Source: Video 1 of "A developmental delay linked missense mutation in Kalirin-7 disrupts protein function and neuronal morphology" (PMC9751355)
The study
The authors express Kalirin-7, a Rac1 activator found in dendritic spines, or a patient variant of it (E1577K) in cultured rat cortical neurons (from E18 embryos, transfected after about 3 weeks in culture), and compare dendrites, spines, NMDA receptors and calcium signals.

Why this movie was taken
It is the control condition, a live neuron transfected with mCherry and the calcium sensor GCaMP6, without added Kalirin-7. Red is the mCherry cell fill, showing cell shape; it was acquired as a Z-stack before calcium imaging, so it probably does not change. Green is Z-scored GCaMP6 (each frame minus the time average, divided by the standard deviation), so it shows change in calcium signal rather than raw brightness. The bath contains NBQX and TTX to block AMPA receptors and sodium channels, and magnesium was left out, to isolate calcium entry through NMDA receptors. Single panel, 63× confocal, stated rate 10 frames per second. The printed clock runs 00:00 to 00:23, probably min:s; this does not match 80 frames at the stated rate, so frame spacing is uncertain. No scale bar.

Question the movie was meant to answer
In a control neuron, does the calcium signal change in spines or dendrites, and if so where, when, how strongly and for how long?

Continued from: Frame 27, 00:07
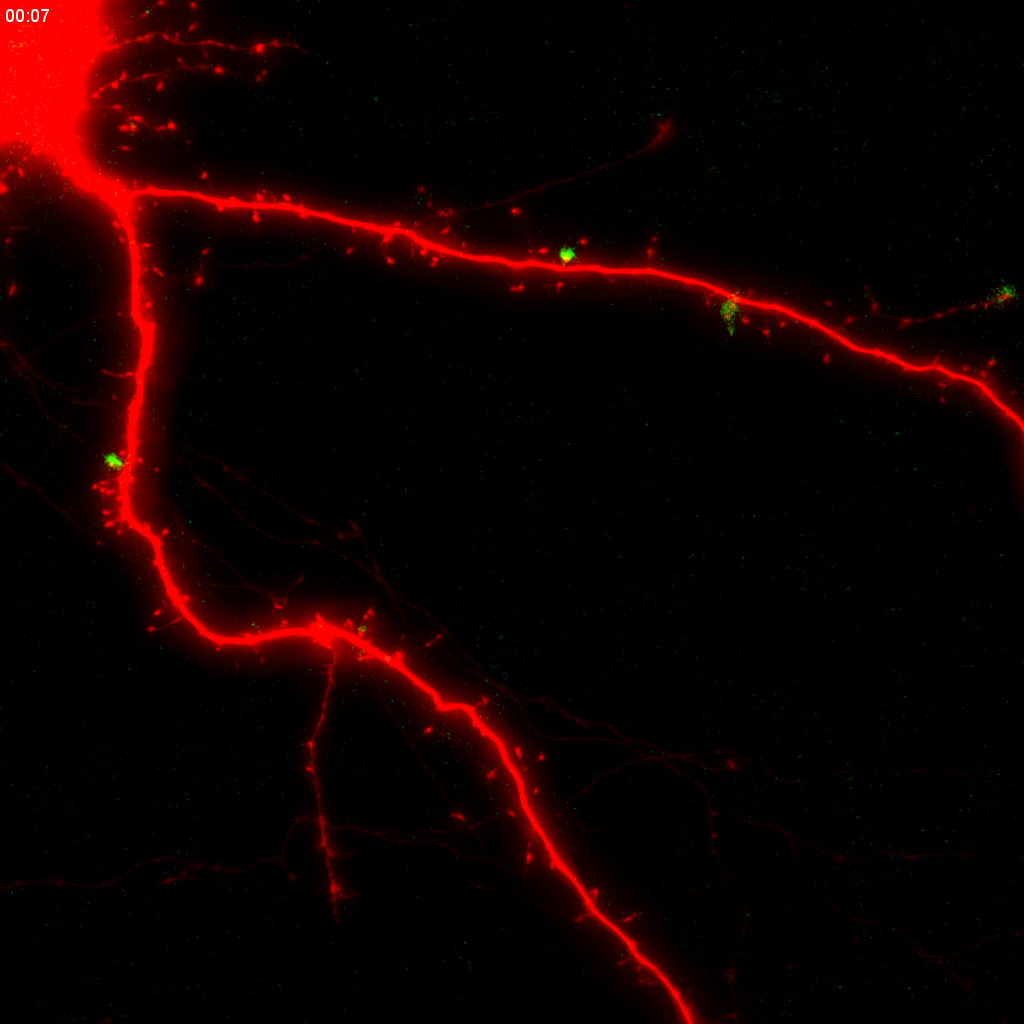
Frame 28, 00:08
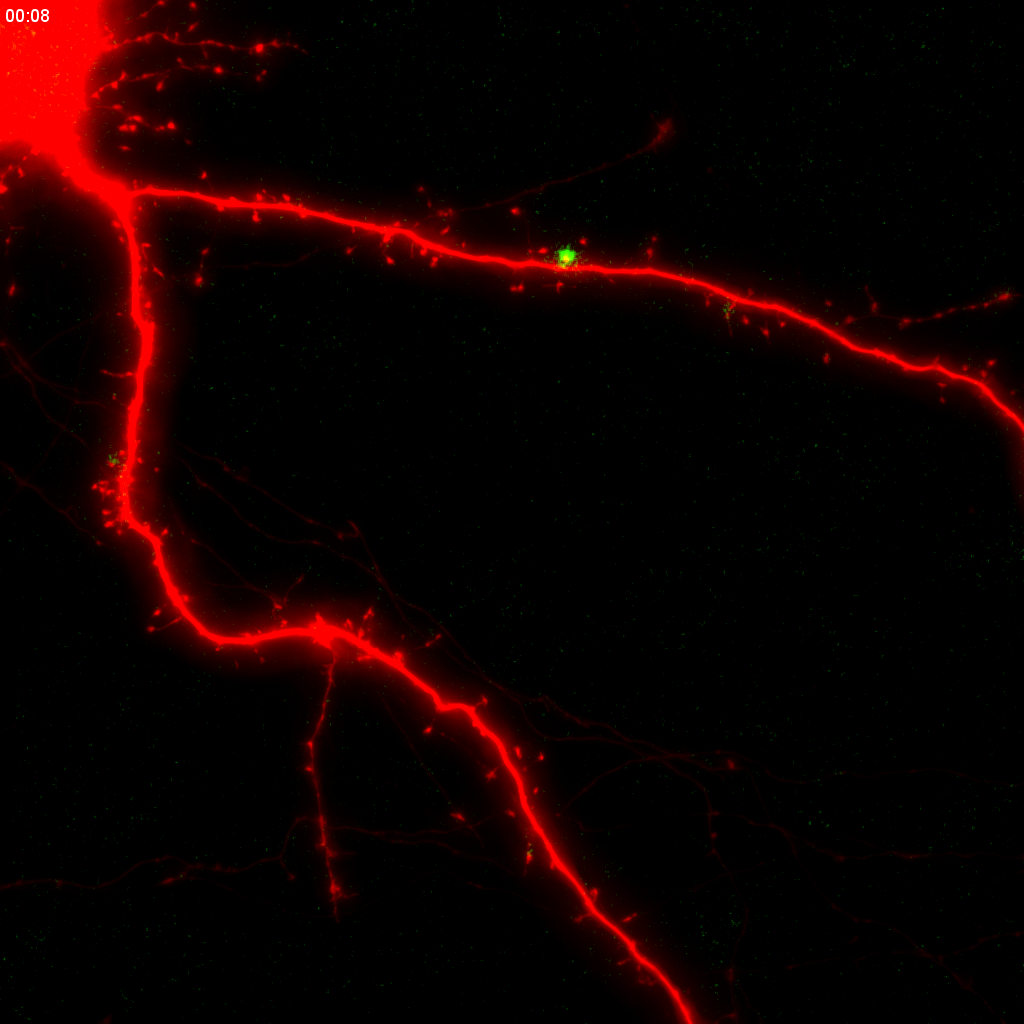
Synapses that gained calcium almost together now part ways, so each spine's calcium seems to follow its own balance of entry and clearance. The stubby spine midway along the second dendrite stays strongly elevated, and its GCaMP6 signal broadens slightly toward the shaft edge. A spine with little neck should lose calcium readily to the dendrite, so this persistence suggests that NMDA receptors are still admitting calcium, or that another vesicle was released. The wider fringe could be slight spillover or out-of-focus light exaggerated by Z-scoring; the shaft farther along stays near baseline either way.

The spine above the first dendrite's bend and the filopodium-like protrusion both fall to faint remnants. In the filopodium, a large membrane area relative to volume probably helps pumps and exchangers clear calcium. The beaded process's tip and the spine beyond the branch point are back at baseline. A faint signal at a spine far along the first dendrite is too weak to call an event yet.

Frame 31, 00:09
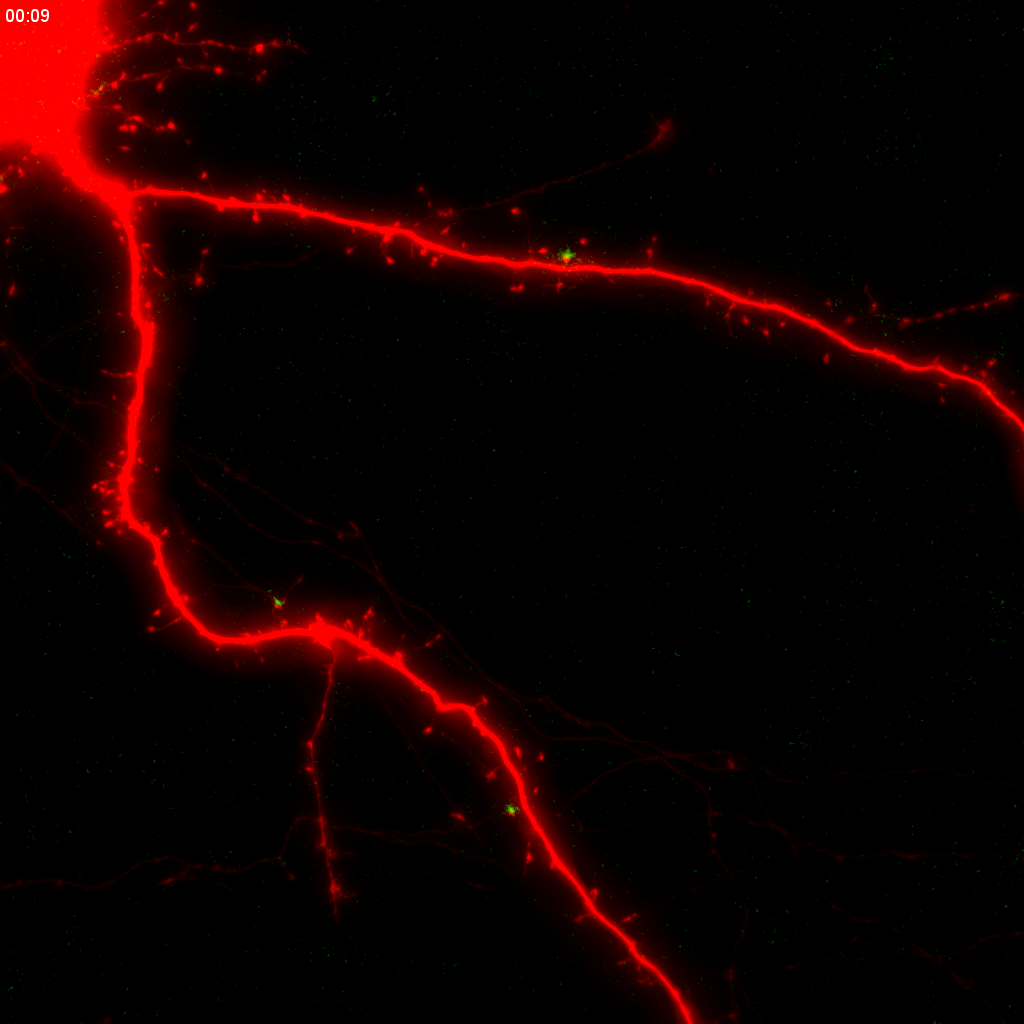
The stubby spine midway along the second dendrite finally clears its calcium. GCaMP6 holds near its peak, reaching the shaft edge, for most of the interval and then falls sharply to a small remnant, without a rise farther along the shaft. This plateau then drop suggests that NMDA receptors kept admitting calcium until glutamate unbound, or that release repeated, although a saturated display could flatten the peak.

Other sites rise briefly. A protrusion at the soma's edge strengthens over successive frames and has nearly faded. On the distal first dendrite, one spine rises and clears before another, farther from the soma, brightens and is still elevated. Shaft between them stays near average, so independent release fits better than a travelling signal.

Calcium has also just risen in a small swelling on a faint process beside the dendrite, before its branch point; whether that is a long spine or part of another neurite is unclear. The earlier faint distal-spine signal vanished without growing, so it was probably a small event or noise.

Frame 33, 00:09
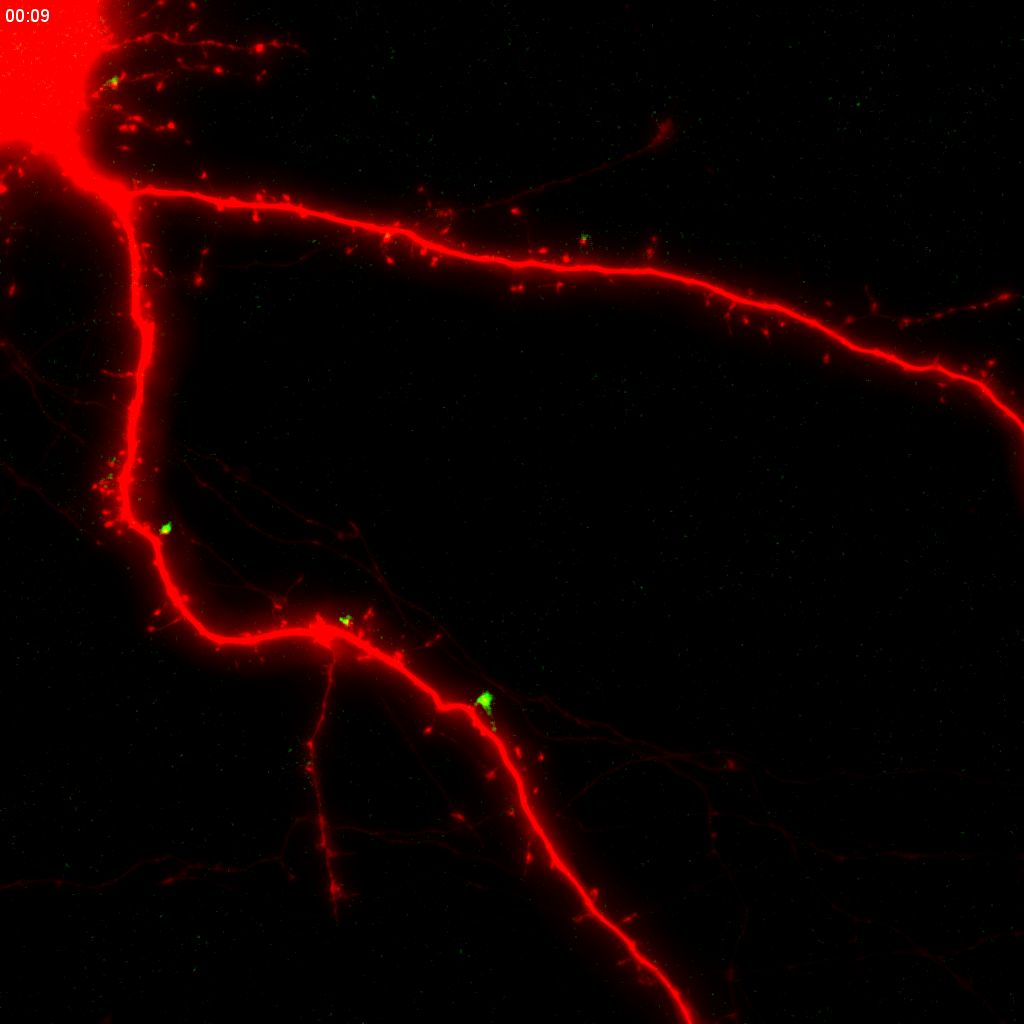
Calcium jumps abruptly in three well-separated spines on the first dendrite, all from baseline to strong within one frame step. One lies just past the first bend, one beside the branch point and one, the strongest, farther out at a kink in the shaft. The shaft between them stays near its average, so a dendritic spike is unlikely; with TTX present, near-coincident spontaneous release onto separate NMDA receptors is the simplest reading. Such fast onsets fit glutamate opening receptors in a tiny spine volume.

The kink spine shows two weaker extensions. A short one follows its visible neck to the kink, as calcium escaping toward the dendrite would. A longer, thin tail leaves the head by a different route, along a barely visible process that meets the shaft edge farther out. Because the foot of that tail lit without the head at about 00:06, it may be a second process or a neighbouring site rather than leak through the neck.

The distal spine and the swelling beside the dendrite have both cleared, the swelling first. On the second dendrite, the stubby spine's remnant disappears as a neighbouring spine rises weakly. Glutamate spillover is possible, but independent release is equally plausible. A protrusion beside the soma also gains calcium, while faint signals in the bend's spine cluster remain close to noise.

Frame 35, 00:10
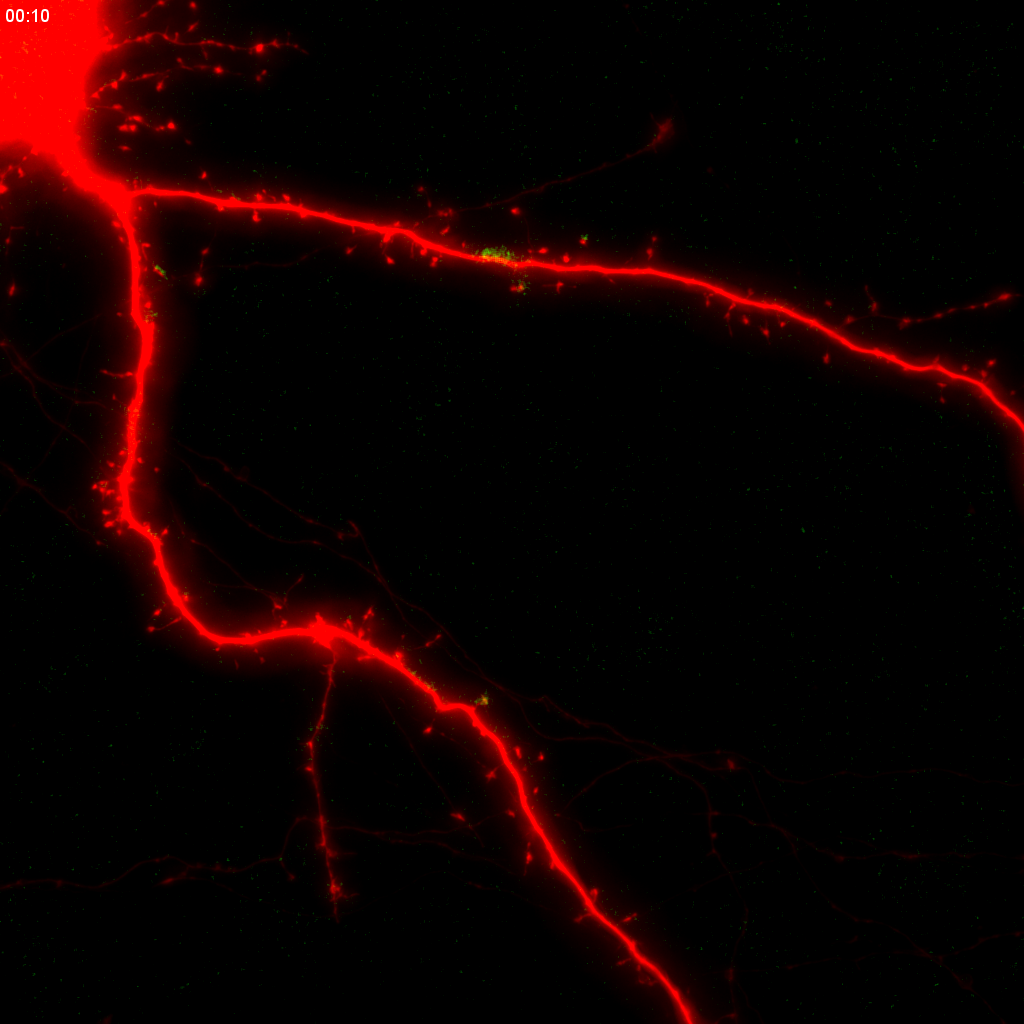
The three spines that gained calcium together on the first dendrite lose it at different times, which supports separate NMDA receptor events over one shared spike. The spine past the bend falls almost to baseline within one frame step and the branch-point spine soon follows, while the kink spine, which rose most, still holds a weak remnant. The thin tail beside it fades sooner than the head and no rise appears farther along, so any calcium reaching the shaft was quickly diluted or removed.

On the second dendrite, the spot at the edge of the proximal shaft that was active at 00:04 lights again for a single frame. Calcium has then just risen in a patch stretched along one edge of the shaft farther out, with a weaker rise at a spine on the opposite side. The shaft beyond stays near average. The patch could be a shaft synapse, an overlapping spine or local store release; the paired spine may be coincidence.

A small site beside the first dendrite near the soma also brightens and is already fading, while a brief spot at the soma's edge has cleared.

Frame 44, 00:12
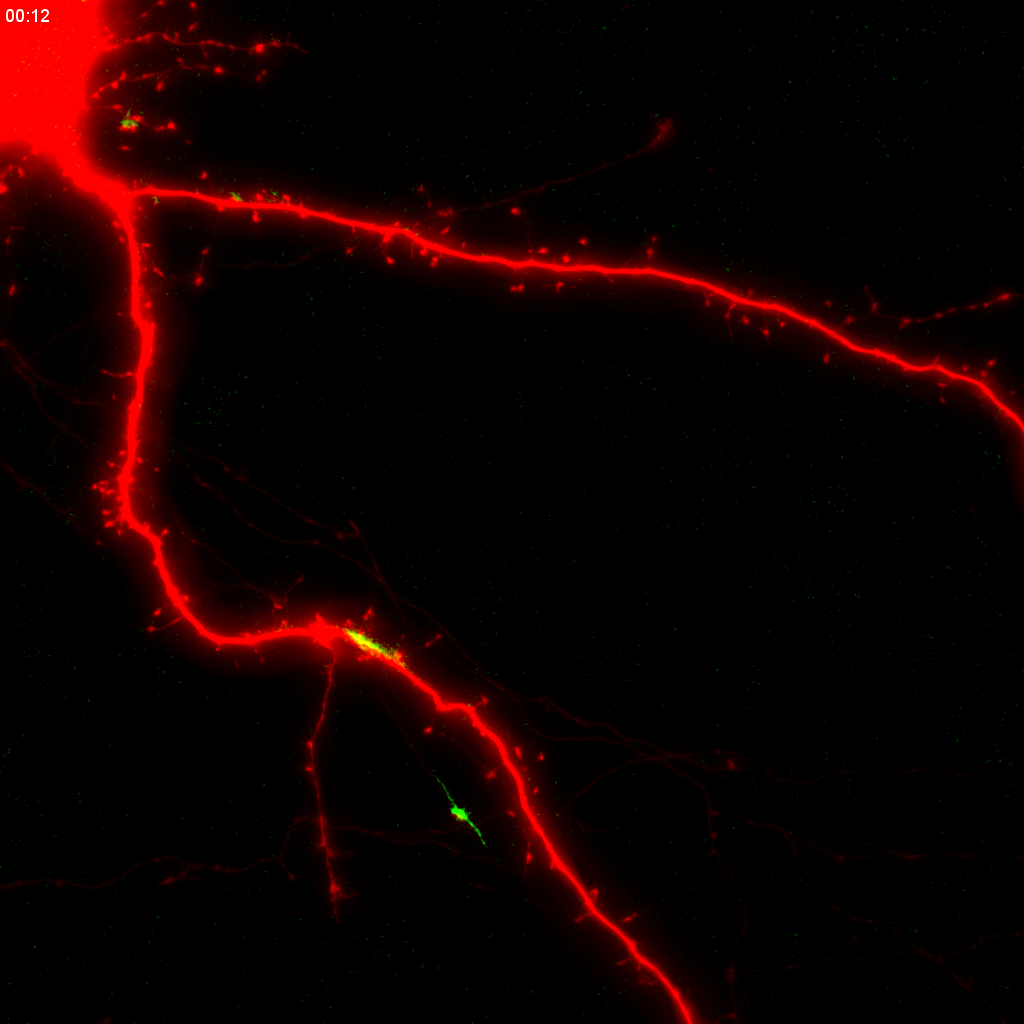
Calcium now extends along dendritic shaft and thin neurite, unlike the compact signals in spine heads. After a spine in the bend cluster rises and clears, two stretches of the first dendrite between bend and branch point light up strongly in the same frame, one after a faint start. Both are drawn out along the shaft and fade together within about half a second. Quiet shaft separates them, so two local events fit better than a travelling wave, although their shared timing leaves local electrical coupling possible.

Beyond the branch point, a third stretch then starts weakly, strengthens and grows back toward the branch point. Meanwhile GCaMP6 rises weakly in a swelling on the faint process below the first dendrite, then strengthens and extends along the process on both sides. Entry at the swelling followed by diffusion is the simplest reading, with no spine neck to hold calcium back, though store release could add to it. Earlier the process also lit nearer the dendrite without its swelling, so it may have more than one entry site. Whether it is axon or dendrite remains unclear.

The second dendrite's patch and paired spine clear quickly, and the site on its proximal shaft edge is active again. A protrusion beside the soma rises and partly fades.

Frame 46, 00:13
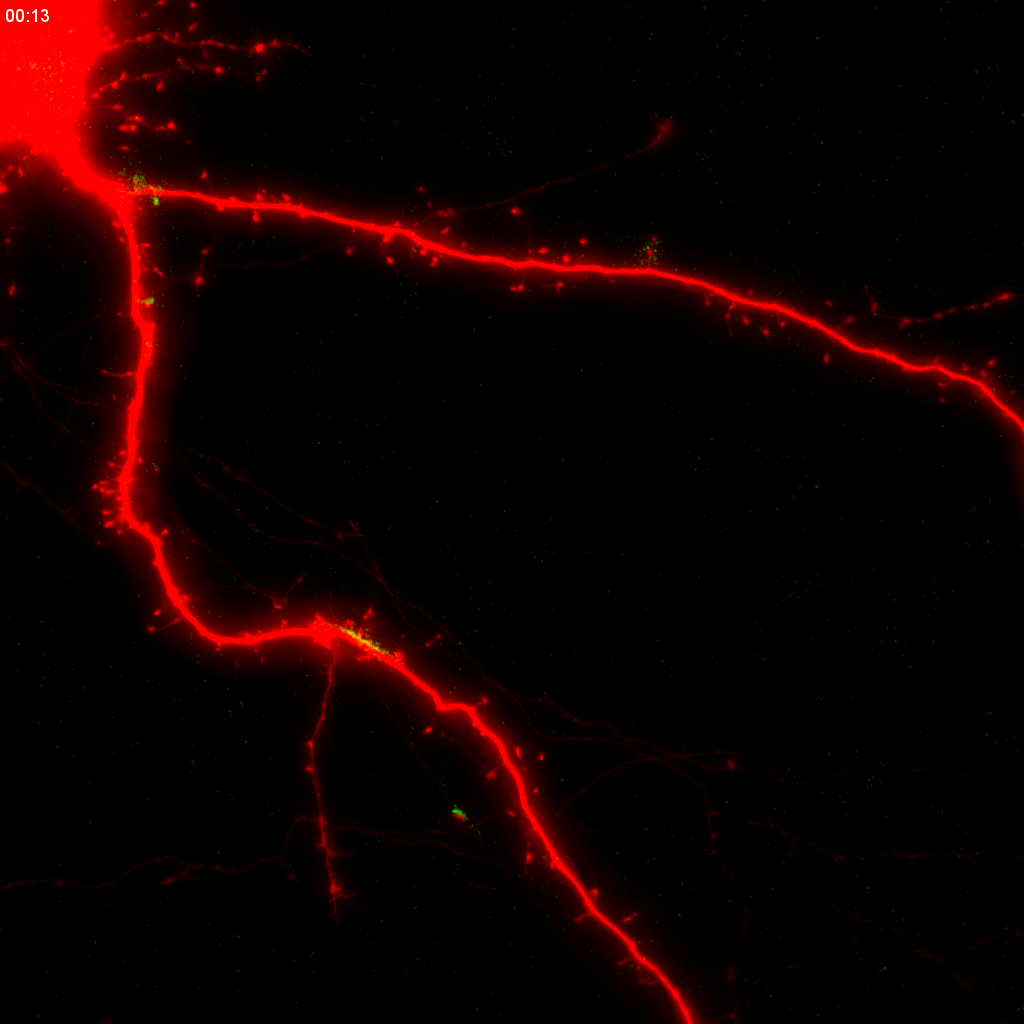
Calcium in the dendritic shaft spreads a little further and then fades in place, so this looks like a contained local event rather than the start of a wave. Just beyond the first dendrite's branch point, the GCaMP6 rise strengthens, widens and reaches back to the branch point, about twice as long as when it began. Within one frame step it then dims to a thin streak of nearly the same length. Neither the shaft nearer the soma nor the side branch lights up. Fading along its whole length, rather than shrinking to one point, suggests that calcium was removed everywhere along the stretch, by extrusion, uptake and diffusion, once entry stopped. Brief store release could have contributed to the widening.

In the thin process, calcium fades from the flanks first, leaving a weaker remnant in the swelling. This supports entry at the swelling; the flanks probably received less calcium and clear it quickly across their large surface for their volume.

The protrusion beside the soma clears, and a diffuse patch rises where the two dendrites leave the soma. The spine-sized site beside the proximal first dendrite that was active in the first frame also rises again, pointing to a terminal that has released more than once. A weak rise lies midway along the second dendrite, and faint specks over the soma are too sparse to indicate a cell-wide rise.

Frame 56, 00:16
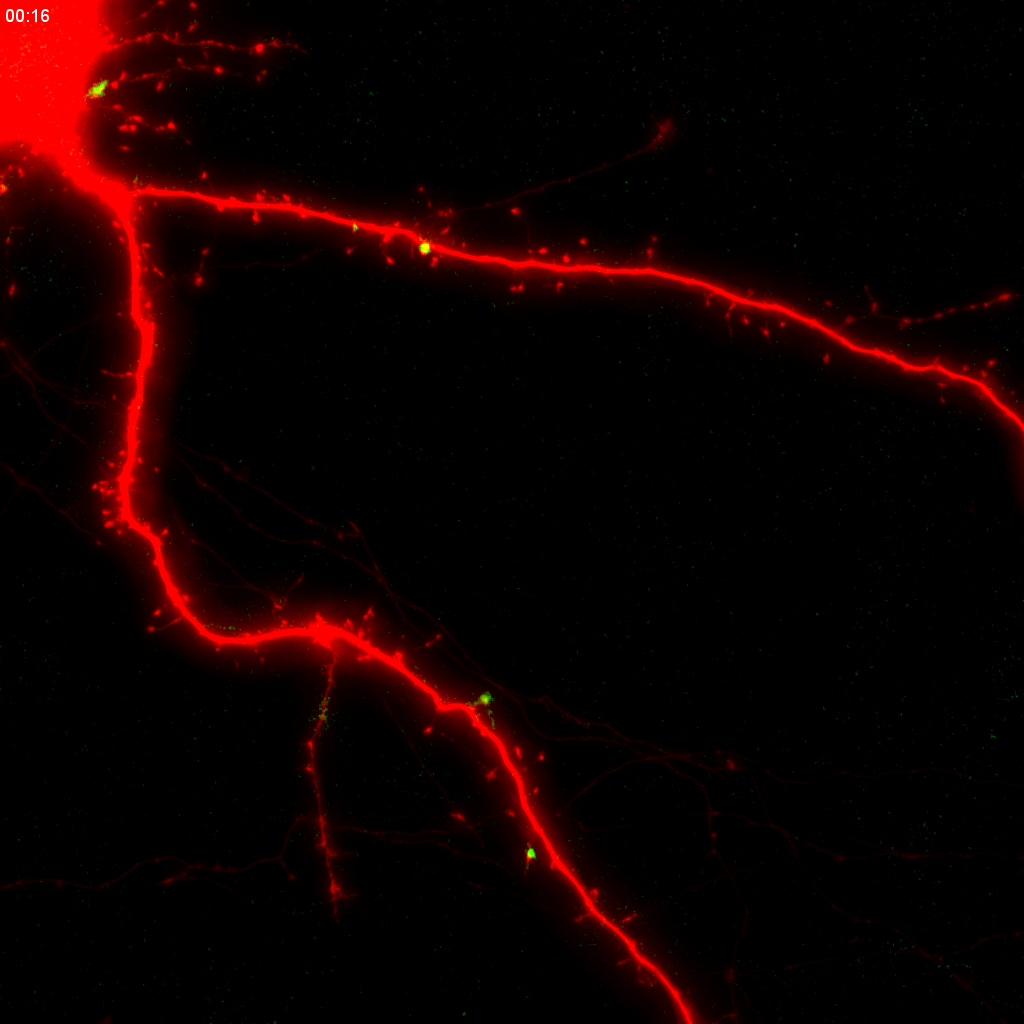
After a near-silent moment, calcium returns at scattered synapses, and a spine that was active before fires again. On the distal first dendrite, the kink spine, the strongest at 00:09, and another farther out gain calcium and stay elevated. The outer signal remains compact. One frame step after the kink spine's head lights up, GCaMP6 also rises weakly along its visible neck to the shaft and, as at 00:09, along the thin tail that leaves the head by another route. The delayed rise at the neck favours calcium leaking into the dendrite; the tail may instead be a separate fine process. The shaft beyond stays near average, so any leak is probably diluted or removed quickly.

Before this, the beaded process tip near the distal second dendrite that was active at 00:07 rises and clears. The first dendrite's proximal segment flashes strongly and then disappears, in the same stretch as at 00:00 and 00:03, supporting a repeatedly active site; release from stores remains possible.

A spine near the second dendrite's base has cleared, while another farther along is now strongly elevated, with a smaller rise nearby. A soma-edge protrusion is also active, and the thin side branch below the branch point shows a faint rise.

